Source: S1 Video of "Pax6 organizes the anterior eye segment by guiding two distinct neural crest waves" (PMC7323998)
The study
The authors use live imaging, photoconversion, cell tracking and mutants to study how cranial neural crest (NC) cells contribute to the zebrafish eye, and whether the pax6a/b genes are involved.

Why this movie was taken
It is part of the basic description of NC cells in embryos without a pax6 mutation or drug treatment. The embryo is Tg(sox10:h2a-tdEosFP): sox10 regulatory sequences drive a nuclear fluorescent protein, so spots are nuclei of NC cells. Colour shows fluorescence intensity, not cell type: blue is low, then green, yellow and white for high (bar at right). Single panel, dorsal view, anterior up; each frame is a maximum projection of a light-sheet (DSLM) 3D stack. The caption gives 10-33 hours post-fertilisation (hpf) at 2 min intervals; the printed clock runs from 10.0 to about 30.2 hpf in the usable frames. No scale bar. White outlines in the late frame are not explained in the caption; they probably mark the eyes.

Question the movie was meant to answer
When and where do labelled NC nuclei appear in the head, and how do their positions and brightness change over time, including relative to the eyes?

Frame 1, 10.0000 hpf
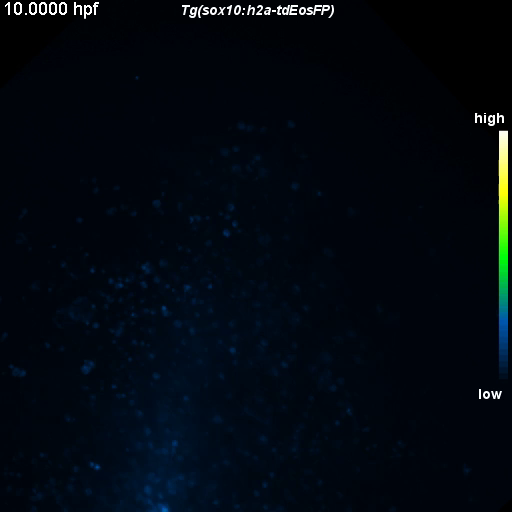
Cranial neural crest cells arise at the border of the neural plate, where BMP, Wnt and FGF signals induce specifier genes such as foxd3 and sox10. In zebrafish they then gather beside the neural keel, become motile and move out as streams; the most anterior cells travel around the optic vesicles and later supply the periocular mesenchyme, including cornea, iris and ocular-vessel support cells. Here the sox10 sequences drive a histone-fused Eos protein, so a nucleus brightens once its cell has switched the reporter on and the protein has been made, folded and accumulated. Because the histone fusion is stable, brightness records accumulated expression rather than sox10 activity at that instant. The movie will follow when and where this happens and how the cells distribute around the eyes.

At 10 hpf, gastrulation is ending and the crest is probably only just being specified. The head has no strong nuclear signal yet: faint dots are scattered widely, with no paired stripes along the neural plate borders and no outline of an eye. These dots could be weak, early or non-specific reporter expression, or autofluorescent cells and debris, so they cannot be called crest. The diffuse posterior glow is probably out-of-focus yolk or tissue background.

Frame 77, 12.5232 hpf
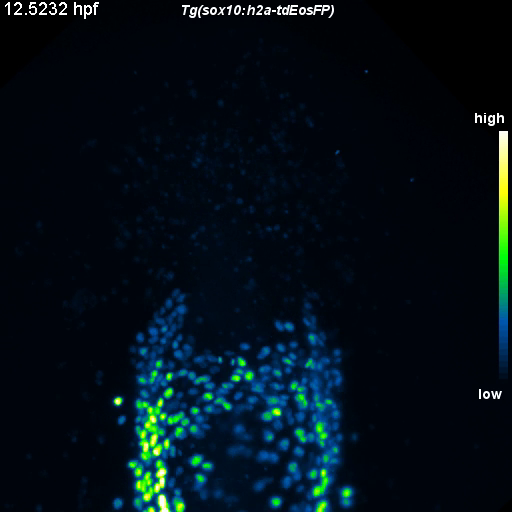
Cranial crest cells have now switched the reporter on strongly enough to reveal two bands, probably along the converging neural plate borders. Dim paired clusters emerge posteriorly around 11.3 hpf; labelled nuclei then multiply and brighten, fastest after about 11.7 hpf, as H2A-tdEosFP accumulates. The bands draw closer together, consistent with convergence of the neural plate into a keel carrying the crest inward.

Their front also advances anteriorly, with dim nuclei at the tips and brighter ones behind. This gradient suggests that the anterior cells began expressing later or more weakly. Forward migration, successive reporter activation and whole-embryo movement could all contribute; these sparse time points cannot separate them.

From about 12.1 hpf, labelled nuclei also bridge the midline between the bands. These may be crest cells over the keel or deeper non-crest cells expressing the transgene, because the projection merges depths. The faint anterior dots never brighten comparably, making them unlikely to be early crest.

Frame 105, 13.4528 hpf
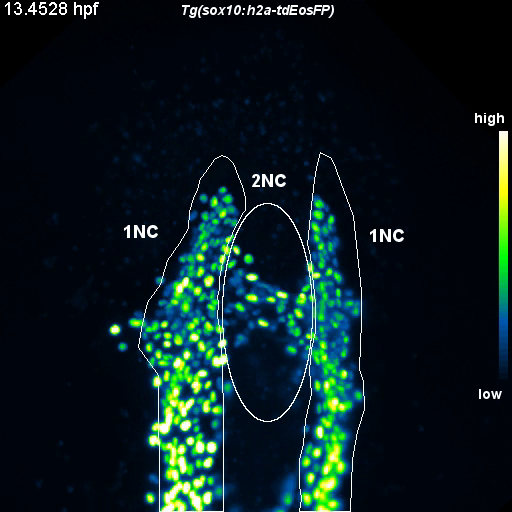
The cranial crest is consolidating into two dense, converging columns, which the authors outline as 1NC, with a separate medial group marked 2NC. That label favours crest identity for the midline cells I had left open, though it does not prove it. H2A-tdEosFP keeps accumulating in both columns, and the formerly dim anterior tips now reach intermediate levels, consistent with later reporter onset there.

The tips advance steadily toward the anterior head. An isolated bright cell outside the left column moves forward too, covering most of the same distance, so tissue-wide movement probably carries much of this advance, with migration or new activation adding the rest.

The medial cells brighten until about 13 hpf, then their bridge thins and the midline behind it clears, leaving many beside the columns. They may be joining the columns as the keel narrows, or moving deeper; fading from reporter shutdown is less likely because the histone fusion is stable and the remaining nuclei stay bright.

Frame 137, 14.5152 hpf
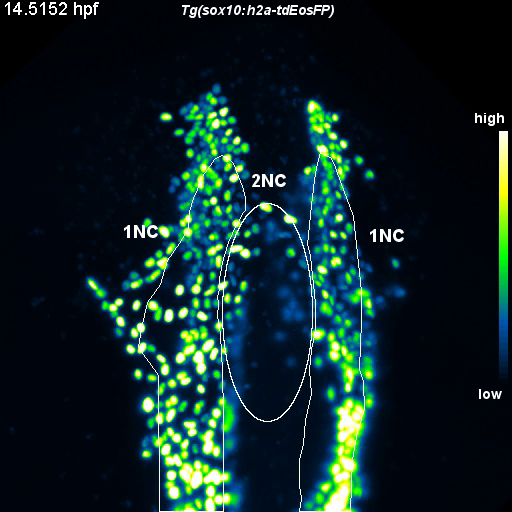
The cranial crest is beginning to disperse: cells on the left flank spread out and leave gaps, as expected if they are loosening contacts and becoming motile, probably through epithelial-to-mesenchymal transition. From about 13.9 hpf, a lateral group fans outward, some with elongated nuclei in line. These may be cells starting around the back of the optic vesicle, though the eye is unlabelled.

Both 1NC fronts pass beyond the outlines, which are fixed and so serve as a reference, while their nuclei brighten. The fronts advance roughly twice as far as the lateral group, so uniform tissue drift cannot explain everything; migration or local tissue elongation probably contributes.

The bright 2NC nuclei shift forward as a thinning arch, leaving only a few near the midline. The columns do not draw closer, which weakens my earlier suggestion that keel narrowing gathers these cells in. Some probably move forward or join the columns; the dim, blurred midline nuclei may lie deeper.

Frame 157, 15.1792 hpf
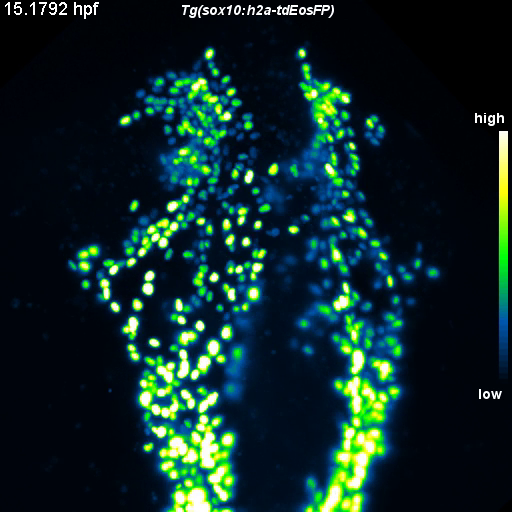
Cranial crest cells are now moving in clearly different directions, stronger evidence of active migration than the general forward advance. One bright cell beside the left front travels steadily outward with almost no forward progress, while the tips of both columns continue toward the anterior head. Uniform drift cannot produce both paths, though local tissue deformation may contribute.

Around this outlier, the left front fans laterally. Farther back, the flank cells line up in a curved strand, leaving a nearly unlabelled area between strand and front. This is the pattern expected if crest cells skirt the optic vesicle anteriorly and posteriorly, although the eye itself remains unmarked. The right side now sends out a similar, dimmer lateral group, which brightens as it moves outward.

Behind the left strand, the sheet thins into lateral and medial files, probably early stream separation. The posterior columns stay dense and bright, and the right one broadens. Few bright 2NC-region nuclei remain at the midline; their fate is still unresolved.

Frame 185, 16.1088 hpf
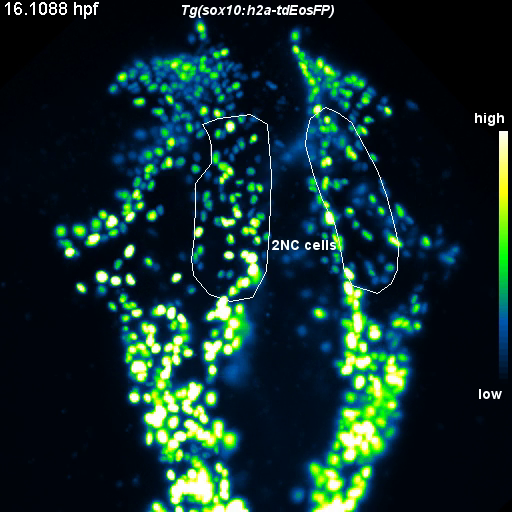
The cranial crest is separating into distinct populations. The left strand's outer end keeps moving outward and forward while its link to the posterior sheet thins to a few scattered, bright cells, opening a gap behind it. These cells are probably rounding the posterior side of the optic vesicle, a route crest takes in other zebrafish embryos [PMC7044464]; separation of the mandibular stream from the next is another possibility, since eye, hindbrain and arches are unlabelled here. The right lateral group also extends outward, but remains dimmer.

The outer edge of the left front had been moving outward; it now goes mainly forward, faster than the tip, so the front broadens into a cap. The right front fans out too. These cells probably follow the anterior side of the optic vesicle. Many front nuclei dim slightly; greater depth or division diluting the histone fusion are both possible.

The authors now outline 2NC as paired elongated groups behind the fronts, while the midline is nearly clear of bright nuclei. This favours 2NC cells settling on either side over loss by reporter shutdown, but without tracking it does not prove that these are the earlier midline cells.

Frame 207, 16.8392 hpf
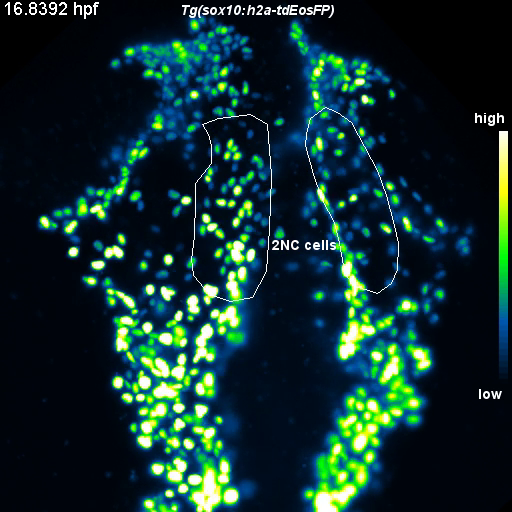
Cranial crest cells are sorting into narrower routes while the cells behind advance into the spaces ahead. The left strand's cells move outward and slightly forward, packing into a narrow chain as the gap between it and 2NC widens. They are probably being steered around an unlabelled obstacle such as the optic vesicle. On the right, a dimmer file extends outward to a similar lateral position.

The strand's separation from the next stream stays incomplete: bright trailing cells move outward and forward after it. Behind them, cells partly fill the space between the lateral and medial files, so my reading of that split as early stream separation now looks doubtful. On the right, however, a medial cleft opens as the posterior sheet bends outward.

Both fronts advance, and the left front narrows at its base as 2NC's anterior end empties. Many 2NC nuclei shift forward; one bright cell crosses the fixed outline outward and forward, so 2NC is not a stationary, sealed group.

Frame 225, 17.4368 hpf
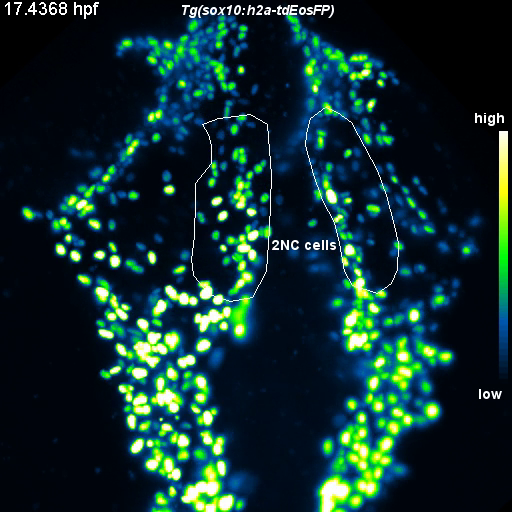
The cranial crest is still sending cells outward in loose files, and those behind are catching up with the leaders. On the left, a leader moves outward and forward, ending slightly apart from the strand. The bright trailing cells follow and spread into an open row, so the strand's outer end broadens; the tight packing I described does not last. Behind them, cells along the next sheet's flank also edge outward.

The bright cell that left 2NC keeps moving steadily outward and forward into the sparse gap. That gap is therefore not closed to crest cells; they may cross over the surface of an optic vesicle that most skirt.

The remaining left 2NC nuclei gather into a narrower medial file as the group's lateral side empties. A thin medial file persists on the right, where elongated nuclei also align in the lateral chain, consistent with directed migration. The right posterior sheet spreads laterally and loosens, probably dispersing later than the left, although better focus could exaggerate the spacing.

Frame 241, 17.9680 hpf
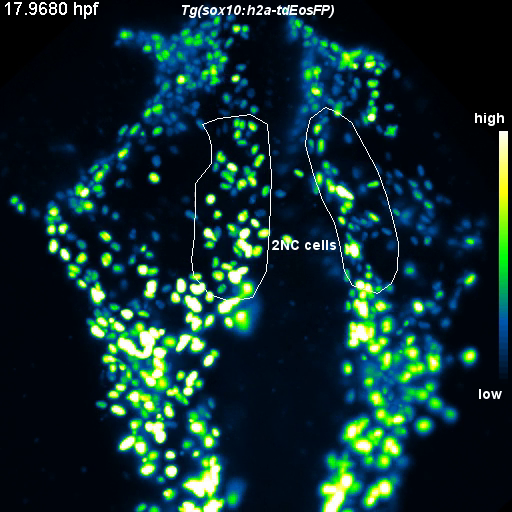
Cranial crest cells are refilling routes that earlier migrants had thinned. On the left, the bright trailing cells reach the outer margin and line up as a nearly continuous file joining the strand to the sheet behind. The gap that had opened behind the strand is therefore bridged laterally, so it was not lasting stream separation.

The left 2NC group moves forward: nuclei repopulate its emptied anterior end, while bright cells at its posterior border crowd in behind. It also spreads sideways, so the narrow medial file was transient. This looks like a moving population with continuing supply, although individual cells are not tracked. The cell that left it still travels outward and slightly forward.

The isolated left leader becomes two dimmer nuclei, possibly a division that splits the histone label.

On the right, bright cells leave the posterior sheet's edge, one moving steadily outward, which supports later dispersal there. The aligned lateral chain loosens and dims, perhaps as cells move deeper.

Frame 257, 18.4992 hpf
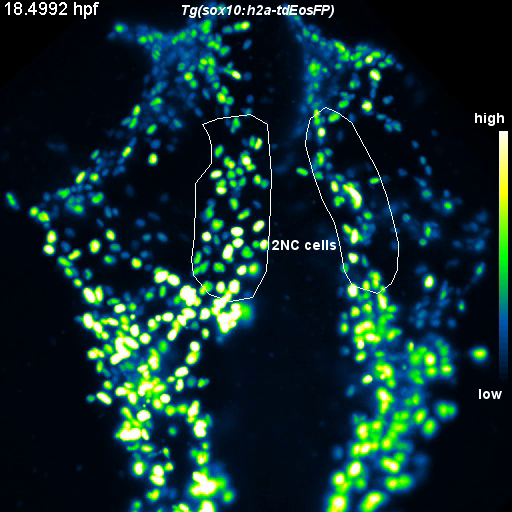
The left posterior crest sheet is loosening as its cells spread apart and some feed forward. A packed arc of bright nuclei breaks up by about 18.25 hpf, and a dark pocket opens between the main sheet and a medial file. Bright nuclei also form an oblique row from the sheet's anterior edge to 2NC's posterior border, whose outer end moves outward and forward. This suggests continued supply to both routes, though not every cell can be followed.

Within left 2NC, bright clumps separate into more evenly spaced nuclei, probably through migration and perhaps mutual repulsion. The anterior end thins again, so its refilling was temporary. The cell that left 2NC pauses, then turns forward, so its outward course did not persist.

The left outer file still extends laterally. On the right, an isolated bright cell continues outward and the dim lateral cells spread, while 2NC remains a sparse file. No eye boundary is yet visible.

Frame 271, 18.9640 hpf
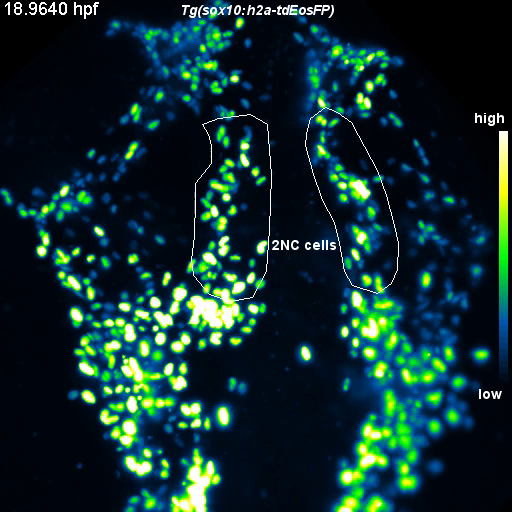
The left 2NC cells stop advancing and pack together at the back of the group. The oblique row condenses at 2NC's posterior border into a bright cluster, fastest after about 18.6 hpf, but the left crest around it now shifts mainly outward, with almost no forward flow, and the number of nuclei within the 2NC outline hardly changes. Compaction therefore fits better than a forward stream arriving faster than it leaves; sharper focus or overlap in depth may add to the brightness. The cluster may itself belong to 2NC: in another embryo of this study, a Wnt reporter is on in both the medial file and a cluster behind it at about this stage. Ahead of the cluster, left 2NC cells draw into a curved file reaching its anterior end, so their even spacing was temporary.

The outer strand and posterior flank continue outward, consistent with lateral migration around the unlabelled eye region. The right posterior sheet loosens further, but its outlying bright cell hardly moves outward, so its advance has paused.

A bright isolated nucleus appears near the midline by about 18.9 hpf without a visible path. Another, medial to the left sheet, follows a blurred glow. Both probably came into focus from another depth; new reporter expression would brighten more gradually. Their identity remains uncertain.

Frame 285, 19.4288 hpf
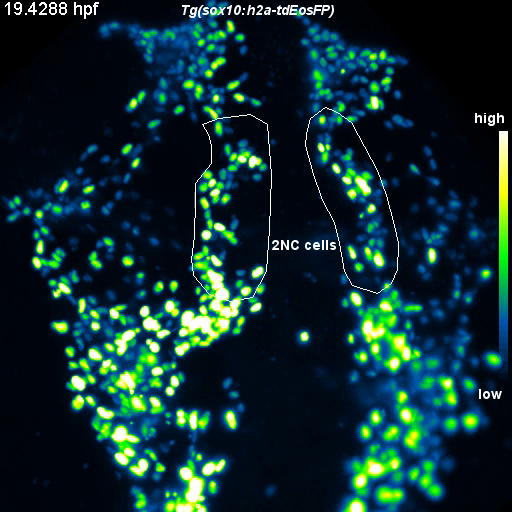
The left 2NC cells are rearranging among themselves while the group as a whole holds its place. The bright cluster at the posterior border draws out into an oblique band, and by about 19.4 hpf a row of bright nuclei straddles the fixed outline. This could look like cells filing into 2NC, but nuclei within the outline stay at about 45 and the surrounding cells drift outward and slightly backward, so there is no net entry. Neighbour exchange within a cohesive cluster is more likely; the authors describe this for 2NC at 18-22 hpf in another embryo, though overlapping depths hide individual paths here.

Ahead of them, several cells gather into a medially bending arch near 2NC's anterior end, while most of the rest hold a lateral file, leaving the medial side nearly empty. These cells are probably following the surface of the unlabelled eye or brain.

The left posterior flank moves outward and slightly backward, so its sheet is spreading locally. On the right, the outlying bright cell moves outward again, and a medial gap opens in the loosening posterior sheet. The midline nucleus persists, but becomes smaller and more compact; its identity remains unresolved.

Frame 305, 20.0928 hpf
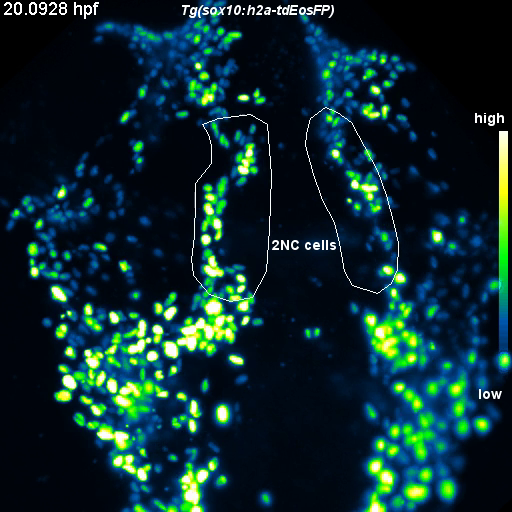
Left 2NC cells are settling into an orderly file while the group shifts slightly backward. Their lateral file closes up into a tight, nearly single-file chain, clearest after about 19.8 hpf, while the anterior arch condenses into a lengthwise cluster with only a narrow gap between them. Cells are probably following a shared boundary, perhaps the unlabelled eye or brain. A row of bright nuclei still runs from the sheet's anterior edge to 2NC's posterior border, but it is not feeding the file: nuclei within the fixed outline fall from about 45 to 38, partly because cells at the back drift out of it.

The midline nucleus splits into two smaller nuclei by about 19.6 hpf, and the pair persists, dimmer by the end. This is probably mitosis, so its earlier shrinkage may have been chromatin condensation. It looks like a living, dividing cell, though whether it is crest remains open.

On the right, 2NC's posterior file thins and shifts outward together with the posterior sheet and its outlying cell. The left sheet moves outward too, so the two sides separate; drift of the whole embryo cannot do this, and widening of the head tissue or lateral migration on both sides is more likely.

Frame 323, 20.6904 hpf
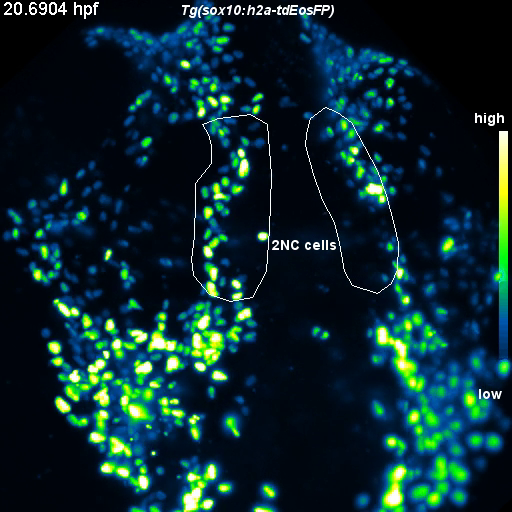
The left 2NC cells are turning from two groups into one loose, curved chain with fewer cells. Nuclei fill the gap between the anterior cluster and the lateral file, while the once tight file opens into spaced cells. This is probably local rearrangement along the same guiding boundary.

A bright, compact nucleus appears just medial to the file by about 20.3 hpf and moves steadily toward the midline and slightly backward. It may have left the chain, though its departure is not resolved, and cells are therefore not strictly confined there. Behind 2NC, the oblique row contracts into a clump. Nuclei within the fixed 2NC outline fall from about 38 to 27 while those just behind it increase, so the back of the group is leaving the outline rather than being refilled. This is probably not active retreat, because the left sheet and lateral strand drift backward with it.

On the right, 2NC nuclei line up into a clearer anterior file, and the posterior clump draws out obliquely as the whole sheet keeps moving outward, probably as its cells begin following a narrower route.

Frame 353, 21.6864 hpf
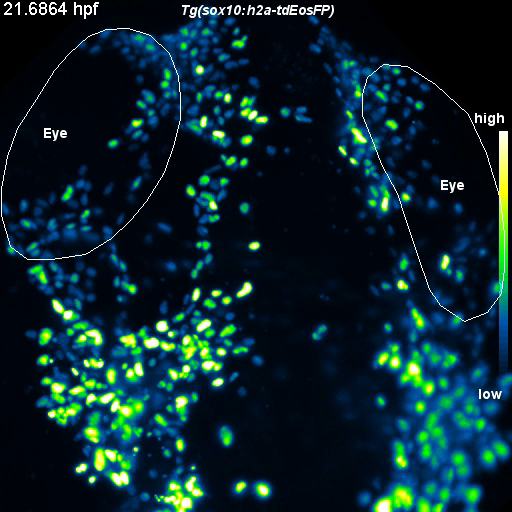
The authors now outline the eyes, from about 21.0 hpf, which supports the obstacle I had inferred: left crest cells sit mainly at the eye's anterior-medial and posterior margins, around a nearly unlabelled centre. The 2NC file runs medial to each eye, probably in the space between eye and brain. From the left eye's anterior-medial side, a loose row also extends outward and backward inside the outline, so some cells probably move over or under the eye; the projection hides which.

The left 2NC chain dims and thins from its posterior end to a few nuclei, while its anterior part keeps its place. Dimming, dispersal or greater depth could each contribute. The clump behind opens into a fan of elongated, obliquely aligned nuclei with a bright leader medially, suggesting renewed directed movement that has yet to refill the file.

Bright nuclei gather on the left front's medial side, and dim ones appear nearer the midline, perhaps moving between the eyes. The compact medial nucleus drifts backward and slightly away from the midline, so its inward course did not persist. On the right, the bright posterior clump separates into individual nuclei.

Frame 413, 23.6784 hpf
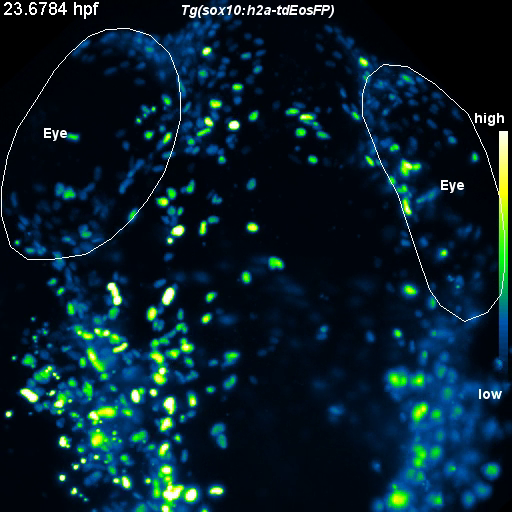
The left 2NC chain dissolves as cells renew their advance between eye and brain. From about 22 hpf, a bright cell leaves the posterior sheet and travels steadily forward to 2NC's posterior end, with others behind, yet the chain loosens into scattered nuclei rather than refilling. This fits another embryo of this study, in which the 2NC clusters dissolve after 22 hpf.

Between the eyes, a row from the left front forms an arch across the midline by about 23.3 hpf, leaving bright cells beyond it, probably through medial migration. Cells also appear over or under the left eye's formerly empty centre, while bright cells beside the right eye cross its outline outward and backward. These may be 2NC cells entering the eye region, as photoconverted 2NC cells do from about this time in a further embryo.

The left posterior sheet thins and gains many bright puncta smaller than nuclei after about 22.7 hpf, following a few near 20.4 hpf. These may be fragments of dying cells, from normal apoptosis or light damage. Medial to it, a large nucleus condenses, breaks into several lumps by about 23.0 hpf and becomes two dim, irregularly lobed groups; this could be a faulty division or the start of nuclear fragmentation. The right sheet dims, but blur suggests depth contributes.

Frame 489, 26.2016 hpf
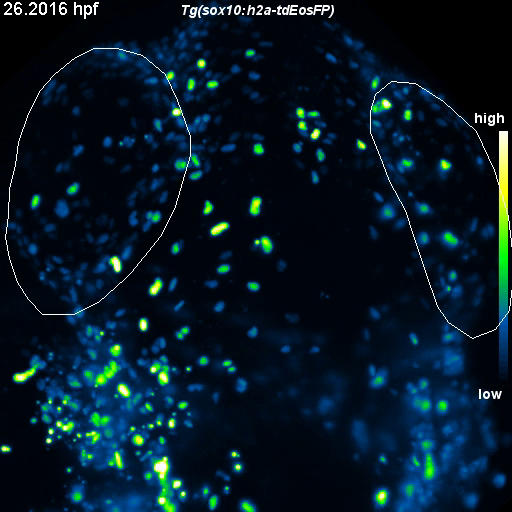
Cranial crest cells are spreading from routes around the eyes into a more even covering of the eye regions. On the left, one bright cell crosses from the eye's centre outward and backward, slowing after about 25.4 hpf, while dim nuclei fill the once-empty centre. The row at the right eye's medial margin breaks up from about 24.5 hpf and spaces out across the eye. This is probably 2NC cells migrating over the eye surface, as photoconverted 2NC cells do in another embryo of this study; depth is unresolved here. The outlines are redrawn at the end, farther back, so crossing them then is not evidence of movement.

Between left eye and brain, the posterior sheet releases well-spaced bright cells that move forward, some also medially. The sheet thins and dims, but its puncta persist. Medial to it, the lobed nuclear pair shrinks into small, bright, round bodies by about 24.4 hpf that remain to the end, the clearest sign yet of cell death. Across the midline, the arch loses continuity, leaving a compact group.

Many nuclei elsewhere continue to dim, probably because sox10 expression declines in future mesenchyme while division dilutes the histone label; bleaching could contribute.

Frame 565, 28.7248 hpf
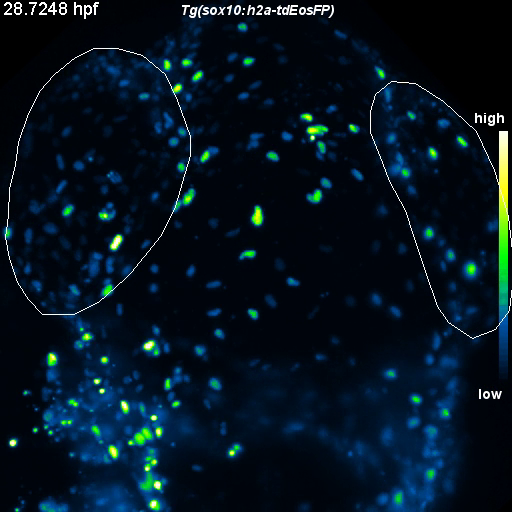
Individual crest cells are now taking separate paths between the left eye and brain rather than moving as a sheet. One elongated bright cell glides steadily forward along the eye's medial margin, while another leaving the posterior sheet turns outward and crosses the eye outline by the end. Since the outline is fixed here, both tracks support active migration; the bright cell within the eye moves little, and may be settling over it.

A faster bright cell, with a single bright punctum trailing behind it, runs forward and joins the compact midline group by about 27.9 hpf; the punctum catches up later. It may be dragging or have engulfed debris, as macrophages do, so its identity is uncertain. Others drift medially, leaving this region sparsely but more evenly occupied.

In the left posterior sheet, a bright lumpy mass breaks into several rounded bodies by about 27.5 hpf, strengthening the case for cell death, though overlapping nuclei could mimic it. The sheet keeps thinning. On the right, cells remain spaced across the eye, one moving slowly outward and backward.

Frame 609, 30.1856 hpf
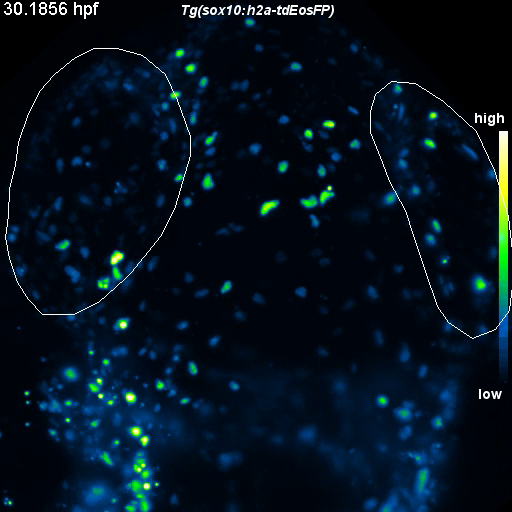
Bright crest cells are still rearranging within a sparse covering rather than all settling. The punctum-bearing cell does not stay with the midline group as I implied: it turns back and moves steadily backward to lie beside two other bright cells, while the group spreads out. The reversal supports active searching, by crest or a debris-carrying macrophage.

At the left eye's posterior-medial margin, a lumpy bright cell appears to pass backward alongside the slow, brightest cell, fastest between about 29.3 and 29.7 hpf. Three bright nuclei end clustered there, though their paths merge. A rounded bright cell from the posterior sheet also moves outward, then forward, toward the margin after about 29.5 hpf, so some recruitment toward this eye probably continues.

The left sheet dims and thins further while its puncta persist, consistent with dispersal and some cell death. On the right, cells remain spaced, one still creeping outward and backward. By 30.2 hpf, labelled nuclei lie around and across both eye regions, but depth and final fate remain unresolved.

